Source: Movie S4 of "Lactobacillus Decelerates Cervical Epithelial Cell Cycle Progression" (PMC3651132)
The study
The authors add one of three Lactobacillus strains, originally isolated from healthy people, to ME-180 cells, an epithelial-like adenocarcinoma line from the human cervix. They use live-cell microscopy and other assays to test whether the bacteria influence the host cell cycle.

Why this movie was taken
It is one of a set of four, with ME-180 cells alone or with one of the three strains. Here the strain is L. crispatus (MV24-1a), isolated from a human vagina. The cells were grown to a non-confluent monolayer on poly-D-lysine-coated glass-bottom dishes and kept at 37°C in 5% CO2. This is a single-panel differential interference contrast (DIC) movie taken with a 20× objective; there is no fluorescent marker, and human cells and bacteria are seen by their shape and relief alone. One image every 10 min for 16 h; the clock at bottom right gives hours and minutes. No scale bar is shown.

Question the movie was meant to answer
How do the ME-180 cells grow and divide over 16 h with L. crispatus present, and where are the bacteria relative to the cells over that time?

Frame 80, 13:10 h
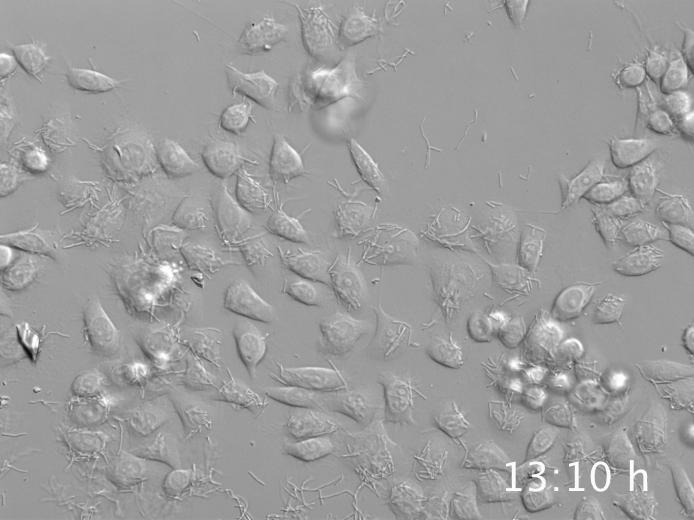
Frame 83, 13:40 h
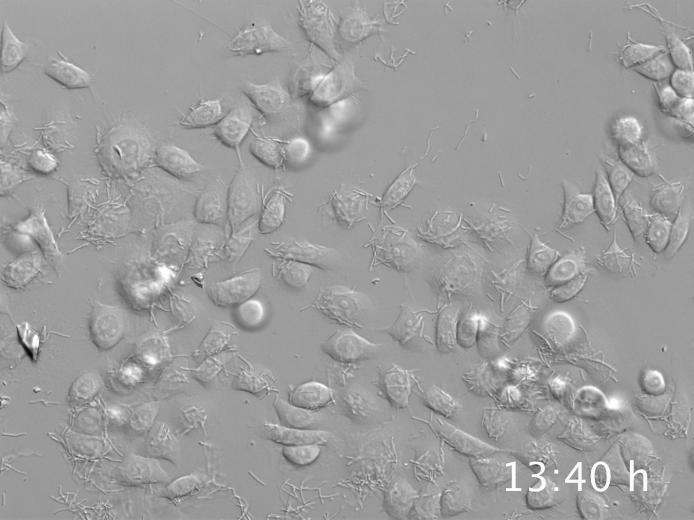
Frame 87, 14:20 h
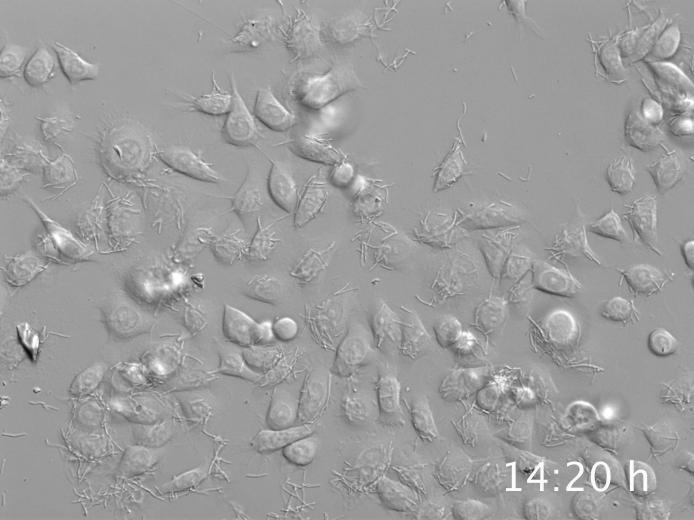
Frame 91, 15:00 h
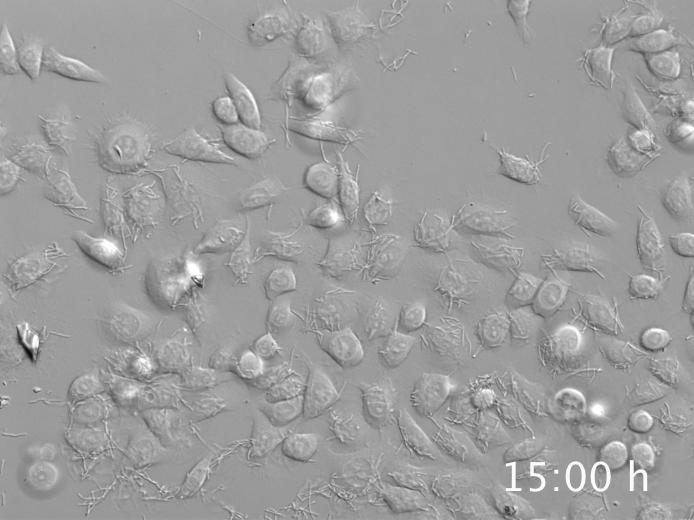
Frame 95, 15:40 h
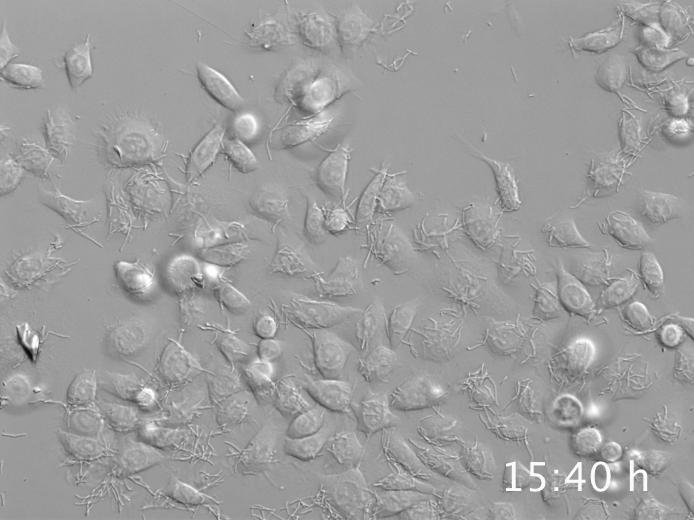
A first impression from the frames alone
A migrating epithelial cell collects substrate-bound bacterial chains one after another. A rod-bearing cell extends to a Y-shaped chain, the chain disappears from the substrate as rods bunch on the cell, and a neighbouring straight chain then trails from its tip by 14:20. The gathered rods stay attached through later shape changes. An earlier cell seemed to do the same with V-shaped chains at about 09:30. Host motility could therefore be an active way of concentrating a non-motile bacterium, alongside random settling. Whether the rods are only on the surface or partly taken up cannot be seen in DIC.

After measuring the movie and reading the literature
Crawling cervical cells pick up lactobacilli they touch
In one movie, three crawling human cervical cells were seen to strip chains of Lactobacillus crispatus off the dish and carry them on their edges, although many chains also came loose with no cell nearby.

What could not be tested comes first. Cause and mechanism need blocked motility, adhesin-deficient bacteria or beads, and inside/outside staining; none is possible here. The population evidence also cuts both ways.

ME-180 cells crawl over glass on which Lactobacillus crispatus lies as short chains. The first reader saw one cell collect chains in sequence. That is there: all 4 of 4 rod groups that the cell reached in frames 82-89 left the glass and appeared on it. The Y-chain site matches its earlier image until the cell comes within about 1 px, then never again (NCC 0.78 to 0.12, then 0.03-0.15). A dark stuck body that the same cell crossed was unchanged afterwards (0.95-0.98). One of the four, a single rod, had shifted before contact, so its link is weaker. Two further cells carry chains, at frames 57-58 and 37-49. These three were picked for viewing, not sampled, and failures were not counted.

The first reader's own refutation test was whether chains vanish equally often without cells. At contact 33 of 78 settled groups were lost per step, against about 5.5% beyond 15 px (ratio 7.6, CI 5.3-11.4). Sites crossed and uncovered within two hours were empty in 68%, never-visited ones in 26% (by site 72% and 38%). Against this, sites that a cell approached to 4-15 px without crossing were lost in 47%; the excess at 0.5-8 px also appears with a rotated mask and is discounted; early loss far from cells was 10-19% per step; and most of a large net vanished between frames 25 and 26 with no cell touching it. So the glass clears partly by detachment, and the share due to pickup is unknown.

In one field each, by eye, L. reuteri is gathered into heaps at cell edges and L. rhamnosus is left in a lawn with bald cells. Neither shows the pickup seen here.

The simplest account is adhesive transfer: chains stick to the cell and its ordinary movement pulls them off (0.9 for the focal sequence). That this supplies much of the load on cells is unmeasured (0.4). Active concentrating is not shown (0.1).

Fig 1C shows this field as stills, and the text says bacteria bind cells and dish; transfer is not discussed in the passages read. The kind is known: motile cells clear loosely bound beads in phagokinetic assays. What is left as new is the setting, living commensal chains on crawling cervical cells.

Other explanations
1) Chains detach by themselves and then land on the cell. For: detachment without cells is common (10-19% per step early; net lost at frames 25-26), and the single rod shifted before contact. Against: late background is 2-4% per step and 4 of 4 groups joined the same cell as it arrived. 0.07 for the focal sequence; a major part of the general clearing of glass.
2) The cell merely covers the chains. For: inflates the 42% at contact. Against: the Y site stays empty to frame 97 after the cell leaves; crossed sites are emptier than unvisited ones at all four lags. 0.02.
3) Position effect: looser or denser rods near cells. For: rotated-mask gradient at 0.5-8 px and 47% loss at 4-15 px. Against: contact excess remains 40-42% vs 12%. Likely adds to the population numbers; does not explain the focal cell.
4) Focus, drift or frame artefact. Drift at most 1.5 px, far rod and dark body stable. <0.01.
5) Directed foraging. No directional test was run; random crawling suffices. 0.1 as an addition.
6) Uptake. Cannot be told in DIC; some rods protrude from the edge.

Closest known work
Nearest: PMC2195451 (opened, passages), phagokinetic track assay: motile cells clear beads along their path, and bead surface chemistry decides whether they can be removed. Same: clearing by migrating cells that depends on how firmly the particle is stuck. Differs: inert beads, no bacteria.
PMC5398735 (opened, passages): Shigella caught by filopodia that retract to the epithelial cell body. Same: host protrusion brings bacteria in. Differs: invasive pathogen, not stripping from glass by crawling.
PMC3172284 (opened, passages): macrophages migrate to and clear S. epidermidis on PMMA beside U2OS cells. Differs: professional phagocytes.
PMC3716708 and PMC5799267: abstracts only.
Left as new: only the setting, living L. crispatus chains carried on the outside edges of crawling ME-180 cells, and an unquantified difference from two other strains.

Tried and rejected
First cell mask merged rod nets with cells; replaced, still imperfect in dense nets. NCC for the straight chain and the earlier V chain was unreliable; judged by eye. The raised loss at 0.5-8 px was dropped as evidence because a rotated mask gives nearly the same (15-18%). Falling free-rod area (0.215 to 0.092 of bare ground) was not used, because detachment also lowers it. The analysis was not run on S2 and S3, where the mask is not valid. Eight literature searches in the open part of PMC found no report of epithelial cells collecting lactobacilli from glass.

